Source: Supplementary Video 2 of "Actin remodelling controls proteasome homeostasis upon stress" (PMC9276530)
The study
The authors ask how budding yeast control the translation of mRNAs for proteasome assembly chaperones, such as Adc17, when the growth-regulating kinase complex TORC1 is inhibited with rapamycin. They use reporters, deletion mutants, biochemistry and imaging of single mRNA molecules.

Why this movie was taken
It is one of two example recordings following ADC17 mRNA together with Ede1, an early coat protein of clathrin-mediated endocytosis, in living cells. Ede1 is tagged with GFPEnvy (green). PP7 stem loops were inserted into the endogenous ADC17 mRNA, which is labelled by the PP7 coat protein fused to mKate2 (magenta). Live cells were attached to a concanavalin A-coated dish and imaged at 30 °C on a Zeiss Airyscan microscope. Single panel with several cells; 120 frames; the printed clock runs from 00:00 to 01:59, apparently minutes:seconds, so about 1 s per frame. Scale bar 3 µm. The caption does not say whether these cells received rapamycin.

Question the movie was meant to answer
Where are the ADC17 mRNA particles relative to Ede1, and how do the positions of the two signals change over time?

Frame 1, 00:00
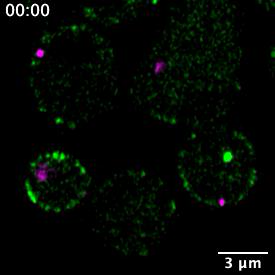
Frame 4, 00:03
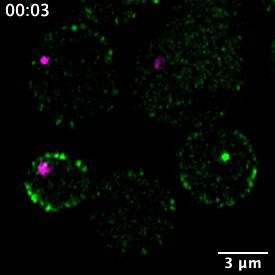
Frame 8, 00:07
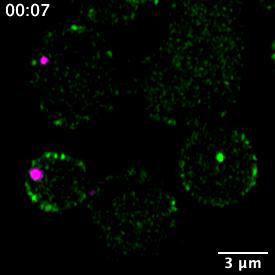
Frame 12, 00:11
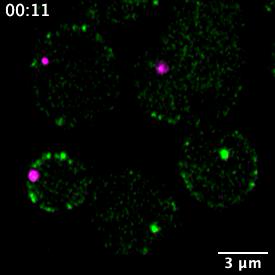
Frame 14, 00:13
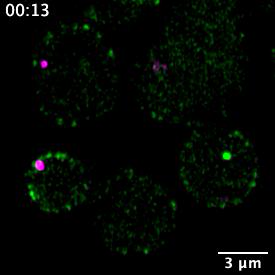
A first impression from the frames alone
The densest Ede1 assemblies never gain ADC17 mRNA, whereas modest cortical patches do meet it. Seen: neither large Ede1 body shows detectable mRNA in any view, including the lower-right body at 01:08–01:14, when a bright mRNA particle is in the same cell only a micron or two away. Much weaker cortical patches overlap mRNA repeatedly. Known from the group's later work, as recorded in the notes: recruitment of ADC17 mRNA to cortical sites needs Ede1's phase-separating region. Inference: high local Ede1 concentration may not be enough, so recruitment may also need membrane, actin-linked partners or a particular Ede1 state. The bodies could also be inert aggregates or sealed in another compartment. Only two bodies and few mRNAs are available, so chance absence is possible.

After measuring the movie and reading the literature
Bright Ede1 blobs simply never met mRNA
Neither of the two brightest Ede1 blobs in this yeast movie carries visible ADC17 mRNA, but one cell shows no mRNA at all and in the other none of the 32 mRNA sightings came within 1.2 µm of the blob, so the movie cannot show that dense Ede1 fails to attract the mRNA.

Ede1 is an early endocytic scaffold that normally sits in cortical patches, and the source paper proposes that it helps hold ADC17 mRNA there under stress. The first reader saw that two bright internal Ede1 bodies never carried mRNA while weaker cortical patches did, and inferred that local Ede1 density is not enough.

The tests the claim needs come first. Two came out against it: mRNA never reached the bodies, and cortical overlap was not resolved above chance. Two cannot be run on these files: a three-dimensional count in many cells, and a compartment marker.

The literal absence is correct for 2 of 2 bodies (0 of 116 and 0 of 69 visible frames). A planted bright mRNA is always recovered; dim ones mostly are not.

Yet the absence carries almost no weight. The lower-middle cell shows no mRNA at all. In the lower-right cell, 0 of 32 detections fall within 1 µm of the body; the 27 clear ones, in three episodes, stay 1.62 µm or more away. Random placement of those episodes gives zero contact 87% of the time. In the lower-left cell, 26% of 74 detections lie by a green peak against about 25% for rotated positions. With brighter patches only, the overlap rises slightly above the null mean, 15% against 9%, but within its range, so weak attraction is not excluded. This does not contradict the paper's larger counts, 29% rising to about 40% with rapamycin.

In Supplementary Video 1, an mRNA approaches internal Ede1 peaks: 1 of 30 frames within 0.3 µm and 6 of 30 within 0.5 µm. Both rates equal chance. The mRNA does not stay, which would fit non-recruitment, but one cell at chance shows neither capture nor exclusion.

The two bodies also differ. The lower-right one creeps, while the lower-middle one covers a median 0.74 µm per second without persistence inside the cell. It may be tumbling in the vacuole, out of reach of mRNA; that is inference, with no marker. Neither body's identity as a condensate is established: known Ede1 condensates needed overexpression or adaptor loss, and this strain lists neither.

The source paper does not discuss internal bodies in the passages read, though a bright one is visible in Fig. 3b. The nearest known result, PMC10792233, found that the Ede1 central region alone forms large cytoplasmic puncta and does not support Adc17 induction. What remains new is only an mRNA count on internal full-length Ede1 bodies, which this movie cannot provide.

Verdict: a true absence in two bodies, without a demonstrated exclusion.

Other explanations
1. Internal Ede1 bodies truly do not recruit ADC17 mRNA. About 8% as something this movie demonstrates, though biologically plausible. For: LCR/CC alone makes large cytoplasmic puncta and does not support Adc17 induction; no lasting capture in Video 1. Against: 0 encounters in the main movie; Video 1 proximity equals chance.
2. The lower-middle body is in a separate compartment, perhaps the vacuole lumen (degraded deposit or autofluorescent granule). About 50% for that one body. For: median 0.74 µm in 1 s; MSD 0.76, 1.31, 2.03 µm² at 1, 2, 3 s; plateau 2-2.5 µm² at 5-10 s, against 0.025 µm² at 1 s for the other body; velocity autocorrelation -0.21 from 22 pairs, so not persistent. Against: no vacuole marker, no untagged control, no clear dark vacuole, and identity assumed across 51 missing frames.
3. Display clipping or codec cross-talk hides mRNA. Raw magenta on green bodies reaches 52-55; correction removes it, bright mRNA would still be seen, dim mRNA could be missed. Partly true.
4. Known Ede1 condensates. Plausible for the lower-right body. Against: published condensates needed overexpression or loss of three adaptors and were not seen in wild type, whereas the strain here has tagged EDE1 with no adaptor deletion listed. A tag effect or another structure is not excluded.

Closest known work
PMC10792233 (opened by keyword passages), same group and nearest: Ede1 phase separation at the plasma membrane is needed for Adc17 induction, and the LCR/CC region for mRNA recruitment to cortical patches; LCR/CC alone forms large cytoplasmic puncta and is insufficient for induction, which the authors link to that localisation. Same: condensed Ede1 away from the cortex is not enough. Differs: truncated protein and functional readout. Left as new: only a count of ADC17 mRNA on internal full-length Ede1 bodies, which I did not find in the passages read and which this movie cannot supply.
PMC9064294 (opened by keyword passages): large liquid Ede1 condensates on overexpression or adaptor loss, cytoplasmic or membrane-linked, not seen in wild type; no mRNA in passages returned.
PMC11821514 and PMC12674472 (search results only, checks, not opened): background on condensates and selective autophagy.

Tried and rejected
Raw magenta near bodies looked non-zero (about 40-55) but is cross-talk, also present in the mRNA-free cell. An uncorrected mRNA detector gave hundreds of false spots at green peaks and was discarded. Whole-cell body tracking in the lower-right cell jumped to cortical peaks (flat MSD); replaced by a tighter region. Tracking the brightest internal spot in Video 1 also jumped to cortex. The per-frame list in a check still mixed in a left-rim peak (for example frame 49), so a check restricted the region; my first draft had counted frame 49 as an internal contact, which I withdraw. The first draft's reading of Video 1 as evidence of contact is also withdrawn, because it is at chance.

